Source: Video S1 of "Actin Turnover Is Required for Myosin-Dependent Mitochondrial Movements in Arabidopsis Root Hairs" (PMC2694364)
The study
The authors image mitochondria and actin filaments in living root hairs of Arabidopsis thaliana seedlings, tip-growing cells, and test how drugs acting on actin, myosin or microtubules affect mitochondrial behaviour.

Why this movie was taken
It is part of the basic description of mitochondria in an untreated root hair, before any drug. It is a single greyscale panel; bright signal is fluorescently labelled mitochondria. The label is probably the dye MitoTracker Red, used for this type of imaging in the methods, but the caption does not say, and the paper also uses a mitochondria-targeted GFP line. Actin is not shown. Images are a single focal plane taken with variable-angle evanescent wave microscopy, which mainly shows the cell cortex near the coverslip. One frame every 200 ms, 96 frames, 19.2 s in total, played back at 10 frames per second. No clock, scale bar or labels are printed; the scale of this file is not certain.

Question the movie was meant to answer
How do individual mitochondria behave over time in an untreated root hair?

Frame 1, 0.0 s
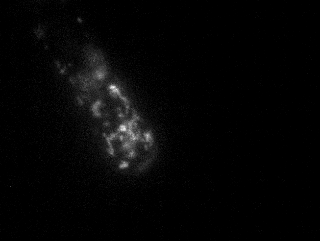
A root hair is a single epidermal cell that grows only at its tip, where vesicles deliver new membrane and wall material. Its mitochondria supply ATP for that secretion, ion pumping and cytoplasmic streaming. In root hairs and other plant cells, myosin XI motors carry organelles along actin bundles through the shank, while finer actin occupies the subapex and the extreme tip is usually rich in vesicles and poor in large organelles. Mitochondria also divide and fuse, so their shape at any moment reflects transport, fission and fusion together. This untreated cell should show how individual mitochondria move, pause and change shape before the cytoskeleton is disturbed.

At this moment the labelled mitochondria are crowded just behind the rounded end of the hair, probably its growing apex, and sparser along the shank. They differ in form: compact bodies, a curved one in the shank, a long thread with a swollen bright end along one flank, and a bent, branched-looking chain in the subapical cluster. That chain could be one tubular mitochondrion or several lying end to end; only shared movement or separation will tell. Hazy patches are probably mitochondria deeper than the well-illuminated cortex. A single frame cannot show whether any are moving.

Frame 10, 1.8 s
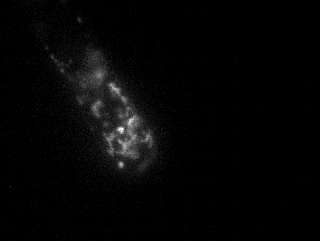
Neighbouring mitochondria in this cell are behaving independently: some stay put while others move or change shape within two seconds, so bulk cytoplasmic flow alone is unlikely to be carrying them all. The curved mitochondrion in the shank barely shifts. In the subapex, a strand reaches tipward from beside the brightest body by about 1.2 s, then lies apart from it by 1.6 s. This could be a mitochondrion sliding past on its own actin track, or a tubule pulled out and divided; overlap in the crowd prevents a choice.

The flank thread loses its swollen end and becomes straighter and more even, as if its contents or membrane were drawn along its length, probably by pulling on actin. On the opposite side of the shank, small mitochondria go from a bent cluster to a line along the cell's long axis, as expected if they follow a cortical bundle. The most apical body rounds up, by contraction or by turning end-on.

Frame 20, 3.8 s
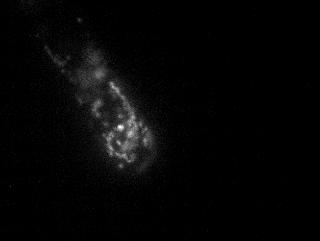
The mitochondrial thread along the flank is lengthening toward the apex while its rear end holds position. Most of the extension comes after about 2.6 s, when a small hook lying just ahead straightens into its line and its front reaches the subapical cluster. The rear dims by less than a tenth, so the added length probably comes largely from that hook, which may be a second mitochondrion lining up or the far part of the same tubule. Pull along an actin bundle, probably by myosin, could do either.

The subapical chain reorganises into a beaded arc around a small, separate body, and the strands that crossed the cluster fade. The beads suggest several mitochondria following a curved path, but one constricted tubule remains possible.

The most apical body elongates by 2.2 s, is compact again by 2.8 s and then dims, so its rounding was reversible; the dimming may mean it is leaving the illuminated cortex. The curved shank mitochondrion stays in place but becomes kinked, with a shallow waist between its arms from about 2.8 s. Staying put evidently does not prevent reshaping. On the other shank flank, the rear of the row keeps creeping away from the tip.

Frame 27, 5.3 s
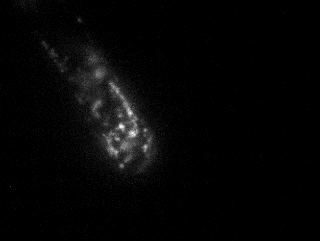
The subapical arc is coming apart. By about 4.2 s a gap opens near its apical end, and the released piece lies as a separate short rod nearer the tip, while the rest shortens and brightens at its free end before that end draws back. This favours several mitochondria briefly aligned, though fission of one constricted tubule followed by recoil would look much the same.

The flank thread keeps its rear end in place and straightens, and from about 4.4 s its front starts to draw back. Brightness builds at this receding front by 4.9 s while the rear half does not dim, so the bright material is not being drained tipward from the rear. A stretched tubule may be shortening as tension falls, or a second mitochondrion may be moving rearward onto its end. Past that bright front, a thin hooked strand now reaches a bright subapical body. It may be a narrow membrane bridge or a second mitochondrion in contact; the label cannot show whether their contents mix.

The curved shank mitochondrion keeps narrowing between its two arms; by 5.3 s the waist is about two thirds as bright as the dimmer arm, without a break. The most apical body is still visible, which weakens my suggestion that it was leaving the cortex.

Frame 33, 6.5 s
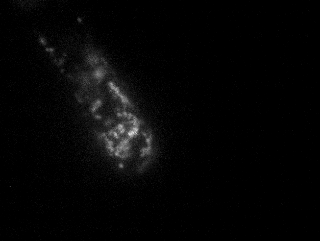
The flank thread is retracting toward its fixed rear end: the front, already creeping back, withdraws from the subapex mostly between 5.7 and 6.3 s, and the remaining rod is shorter and thicker. Tipward pull has probably been released, letting an elastic tubule recoil to its anchor. The hooked strand stays behind and joins a small neighbour in a beaded arch by 6.3 s. This parting favours two mitochondria in contact, though a thin bridge that snapped would look the same.

The curved shank mitochondrion finishes narrowing at its waist, nearer its tipward end. By 5.9–6.1 s it is a short rod and a small dot, still apart at 6.5 s. This slow thinning before a break is the best candidate for fission so far; in other Arabidopsis cells, elongated mitochondria break at such narrow necks [PMC4585081]. A dim connecting tubule could persist. The two pieces barely move apart, so division would not require rapid transport.

On the opposite shank flank, two mitochondria have condensed into compact bodies and drift away from the tip, leaving small ones in place behind them. Nearer the tip, the short rod moves back into the cluster while the most apical body stays put, again showing independent control.

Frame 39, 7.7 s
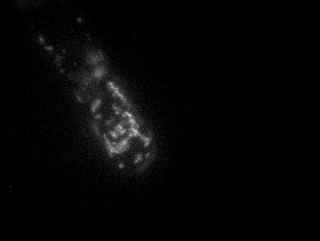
The mitochondria of the subapex are being redistributed among new partners, as one chain comes apart while another forms. The beaded arch leaves its rear bead behind by about 7.1 s, and the remainder straightens along the flank, roughly in line with the stationary flank rod. This supports separate mitochondria in the arch and suggests that they are drawn onto a shared cortical track, probably an actin bundle.

Nearer the tip, the curved chain on the same flank splits. From 6.9 s a thin strand links its rear part to the arch, while its apical part is left by 7.1 s as a separate short rod. By 7.7 s the strand ends in a swelling, and a second arm crosses the subapex from the same junction. The junction could reflect fusion, but contact or crossing actin tracks would look the same.

The two pieces of the curved shank mitochondrion remain apart, strengthening the case for fission, and the most apical body still holds its place.

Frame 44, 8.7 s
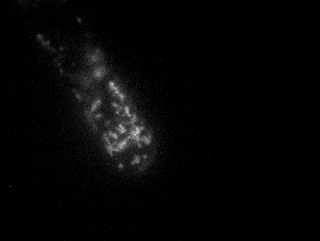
The mitochondria around the subapical junction are bunching into a compact knot while the chain behind them breaks up. The flank chain that joined the rear of the junction thins from about 8.3 s, and by 8.7 s it is a row of short bodies leading to a bright, beaded cluster. The thin strand to the tipward swelling has lost its clear outline amid neighbouring bodies. This favours separate mitochondria converging where actin tracks probably meet over a single branched, fused organelle, but crowding could hide real connections.

Across the subapex, the L-shaped pair parts at its corner by 8.1 s and touches again by 8.7 s, when the crossing arm is a straighter rod. Such quick parting and rejoining suggests contact without lasting fusion. Beside it, the inner cluster remains two distinct bodies, which hold their places while the arm beside them changes.

The flank rod shortens slightly from its front, its rear still fixed. On the opposite shank flank, the two compact bodies keep drifting away from the tip. The divided shank pieces and the most apical body stay put, so neighbouring mitochondria still behave differently.

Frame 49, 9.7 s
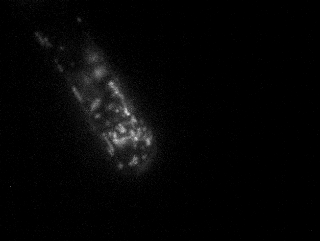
The anchored flank mitochondrion and the body ahead of it become bridged again. The body ahead lengthens rearward at about 8.9 s, and by 9.3–9.7 s a thin, dim strand spans the gap, while the anchored rod's own front thins and its rear stays fixed. The strand could be drawn out of the rod, as in its earlier extension, or could reach back from the body ahead, so a second tipward pull on the rod is possible but not established. Contact and fusion remain indistinguishable until the two move or part.

On the opposite flank of the shank, a faint mitochondrion becomes a long thin thread at 9.1 s, then a shorter, brighter rod by 9.3–9.5 s. It may have stretched and recoiled, though entry into the illuminated cortex could add to the change.

In the subapex, the L-shaped pair separates: one arm stays as a straight rod along the flank, while the other forms a hook with an inner body. This strengthens the case for transient contact. The knot loosens into smaller bodies, so its gathering was brief. The divided shank pieces and the most apical body stay put.

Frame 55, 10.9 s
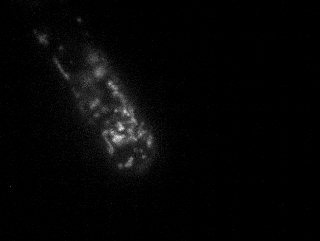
A mitochondrion on the shank flank opposite the anchored thread is moving away from the tip. Its rod lengthens rearward from about 10.1 s, and by 10.5 s it belongs to one thin thread that runs back over small mitochondria already resident on that flank. By 10.9 s most of its brightness is a compact thread farther back. A dim, short piece remains near the old front, so the rod either shed its trailing end or slid off another mitochondrion lying there. Travel along a cortical actin bundle, probably pulled by myosin, fits this. Fusion with the residents is possible, but passing over them would look the same.

The anchored thread, meanwhile, keeps its rear end and a dim link to the body tipward of it, so mitochondria on the two flanks behave independently.

In the subapex, the inner hook draws into a compact cluster, while the straight flank rod acquires a bent link to neighbouring bodies at its rear. The divided shank pieces remain in place, still without visible rejoining.

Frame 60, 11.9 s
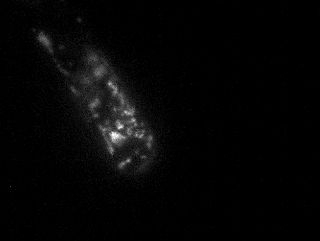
The mitochondrion on the shank flank carries on away from the tip until it reaches the more basal body. Its rear-facing end thickens by 11.3 s, it closes the gap by 11.5–11.7 s, and by 11.9 s its brightness is concentrated at the basal body; its bulk has travelled a little more than one hair width since 9.7 s. The faint strand along its path lies where small resident mitochondria sat before it passed, so it is probably mostly those, perhaps with a shed tail. This favours transport of a whole mitochondrion along a cortical bundle, probably by myosin on actin, over stretching of a tethered one. Whether it fuses with the basal body is hidden by overlap.

The two divided shank pieces nearly rejoin around 11.3–11.5 s and remain close, which weakens my fission reading; they may have stayed linked by a dim tubule or merely touched again.

At the apex, the largest body and its small neighbour meet and straighten into one rod, through contact or fusion. Behind it, the straight flank rod and its bent link align along the cortex, while the inner cluster compacts. The anchored thread thins midway but keeps its rear end.

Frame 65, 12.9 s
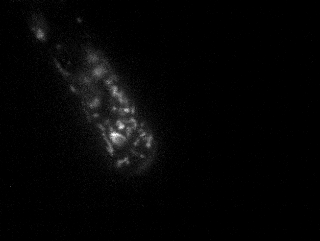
The anchored mitochondrion on the shank flank is now shifting its bulk toward the tip, and its rear anchor is probably giving way. The rear end holds until about 12.3 s, then dims as brightness gathers farther forward, leaving a faint remnant that begins to creep away from the tip. Its front also parts from the tipward body, which becomes a beaded row across the hair. That parting argues against stable fusion. Release of the anchor under continued pull on actin would fit, but so would a separate rear mitochondrion parting company, or a rear sinking below the illuminated cortex.

On the opposite flank, the basal body draws in its near tail, compacts and drifts farther from the tip, while the strand behind it stays put, as resident mitochondria would.

In the subapex, the inner cluster holds as a bright wedge with one sharp edge, and its earlier link to the flank rod fades. The joined apical pair kinks and shows a short spur without separating. The rod and dot of the divided shank pair part again by 12.1–12.5 s with no visible bridge, so their approach did not last.

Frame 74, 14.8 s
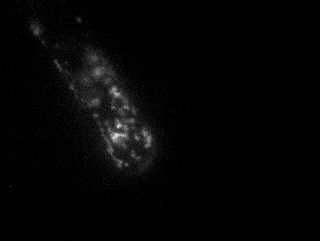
Another mitochondrion leaves along the shank flank away from the tip. From 13.3 s a short body draws out of the resident strand, spans the gap to the basal body as a streak at 13.7 s, and by 14.1 s is a separate small body that slows and fades ahead of it, still a small dot at 14.8 s. The residents stay behind. Its one-way advance fits a mitochondrion, or a piece pinched from the strand, carried along the same cortical bundle as its predecessor, probably by myosin, better than a tubule that stretched and recoiled.

Farther forward on that flank, the straight rod sends its tipward end out between 14.1 and 14.6 s and meets the joined apical pair. By about 13.5 s a small bud has parted from that pair. It comes from the spur, on the side facing away from the flank, while the side where the small neighbour joined stays whole. The pair has therefore not simply come apart where it met; division at a new place after fusion is possible, though overlap cannot be excluded.

On the opposite flank, the anchored mitochondrion draws in its front and becomes a compact body whose rear lies ahead of its old site, while the faint remnant creeps farther from the tip. It has either given up its first anchor or lost a rear piece. The divided shank pieces stay apart.

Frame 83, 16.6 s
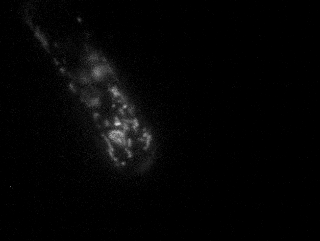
A cluster in the subapex is reorganising into a broad, mottled patch: its bright bent bar fills out from about 15.4 s and shows net-like texture by 16.2–16.6 s. Several mitochondria have probably packed together, or one has folded or flattened against the cortex. Tipward of it, two neighbouring bodies merge into a short rod that drifts toward the patch, as does another rod beside it, which suggests a local convergence of actin tracks.

On the shank flank, a third departure follows the same route. From 15.0 s a strand grows rearward out of the residents, reaches the basal body by 15.4–15.8 s, and by 16.6 s has gathered into a rod there, leaving small residents at their old places. The basal body dims meanwhile, so this rod is probably the new arrival, overlapping or merged with it. Repeated travel in one direction suggests a lasting cortical bundle serving as a track away from the tip.

Farther tipward on that flank, the rod that met the larger apical body shortens from its rear while that body dims, so its rear is apparently not fixed. The apical body may have been drawn into the rod or left the illuminated cortex.

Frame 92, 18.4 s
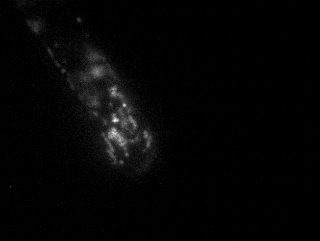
Mitochondria that converged in the subapex are now being gathered into an elongated mass. By 17.0–17.2 s the mottled patch meets the rod beside it; it then narrows and lengthens along the hair, with a thin tail toward the tip. Alignment on shared actin tracks could do this, and the quick change in outline argues against one mitochondrion flattened in place. Whether the members fuse is still hidden.

Behind the apical flank, the clustered bodies resolve into a rod and a thin curved strand that reaches toward the mass by 18.4 s. The branched body nearer the tip loses its inward arm and becomes a simple curved rod.

On the shank flank, the newly arrived rod compacts by 17.0 s, continues away from the tip and rounds up. A fourth thread then draws out rearward from the residents by 17.8–18.4 s without clearly reaching it. Each departure runs the same way while two small residents keep their places, which fits intermittent, probably actomyosin-driven loading onto one cortical track.

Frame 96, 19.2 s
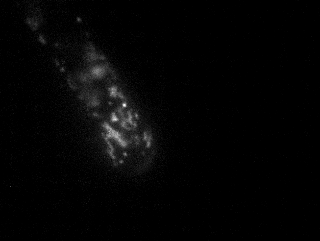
Mitochondria gathered in the subapex now form a straight, narrow bar along the hair's axis, consistent with alignment on shared actin tracks. The tipward tail separates as a small dot by 18.6 s, and the bar's rear end reaches toward the shank flank by 19.0–19.2 s. The curved strand reaching toward it fades, while its neighbouring rod loses its outline in a looped cluster, so that approach brought no visible lasting connection.

The shank-flank thread parts by 18.6 s: its leading portion compacts and moves on away from the tip, fast at first and then slower, while two small residents stay put. This completes the fourth such departure on this flank since about 9 s. Renewed myosin pulling would explain the run; whether one mitochondrion divided or aligned ones parted remains unresolved.

Over these 19 s, some mitochondria rest, stretch, shorten, cluster and separate independently of their neighbours, while others leave one after another along the same flank, probably under local actomyosin control. Fission and fusion are plausible, but without a content-mixing marker neither is proven.

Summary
This root hair's mitochondria crowd in the subapex and are sparser along the shank. They probably move by myosin pulling on actin bundles, some of them held by local tethers, which would place ATP supply near tip secretion. Actin is not shown here; in other Arabidopsis root hairs most mitochondria moved along longitudinal actin bundles [PMC3953408]. The thread on one flank extended tipward (2.6–3.8 s), began to shorten at about 4.4 s and drew back to its rear end, mostly at 5.7–6.3 s. A dim bridge to the body ahead returned at 9.3–9.7 s. Its rear held until about 12.3 s, then dimmed and was not re-occupied, and the thread became a compact body slightly nearer the tip. On the opposite shank flank, two mitochondria drifted slowly away from the tip until about 9 s, and four faster departures followed (from about 9, 13.3, 15.0 and 17.8 s), all away from the tip, while small residents stayed put. A curved shank mitochondrion narrowed from 2.8 s and became a rod and a dot by 5.9–6.1 s with little travel. Subapical mitochondria formed an arch (6.3 s), a knot (8.7 s), a mottled patch (16.6 s) and a straight bar (19.2 s), while their neighbours behaved differently.

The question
The movie answers this partly. It clearly shows that individual mitochondria behave independently and change from moment to moment: they rest, stretch, shorten, travel, and join or leave groups within seconds. Long travel was not random in direction: on one flank every clear run went away from the tip. The best evidence is the flank thread at 3.8, 6.5 and 14.8 s, the opposite shank flank at 9.7–11.9 s and 15.0–19.2 s, and the subapical regrouping at 14.8–19.2 s. Fission is plausible at about 6 s: the waist thinned for three seconds first, and after a near-rejoining at 11.3–11.5 s the pieces parted again with no visible bridge. Fusion is not shown, because contact, overlap and mixing look alike. Crowding and a single cortical plane prevent tracking every mitochondrion throughout, and the uncertain scale prevents speeds in micrometres.

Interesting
First, one shank flank carried mitochondria only away from the tip, each run passing or leaving the same small residents; one covered a little more than one hair width in about 2 s. A lasting bundle of uniform polarity could do this, with return traffic elsewhere in the cell. I am confident of the direction in this plane, not of the cause. Imaging actin with mitochondria in three dimensions would test it.

Second, the flank thread's rear held one site for about 12 s through stretching and shortening, then let go or shed its rear piece. This could mean a tether to cortical ER, plasma membrane or actin; in other Arabidopsis cells, ER mesh stretches and releases elongated mitochondria [PMC4585081]. I am moderately sure of the site and unsure of the tether. Imaging ER and actin together while inhibiting myosin would help.

Third, the curved shank mitochondrion thinned into two pieces that scarcely separated. Fission without transport is likely but not proven; my confidence is moderate. Photoactivating matrix GFP in one piece would reveal continuity, and labelled DRP3 should mark a true division site.

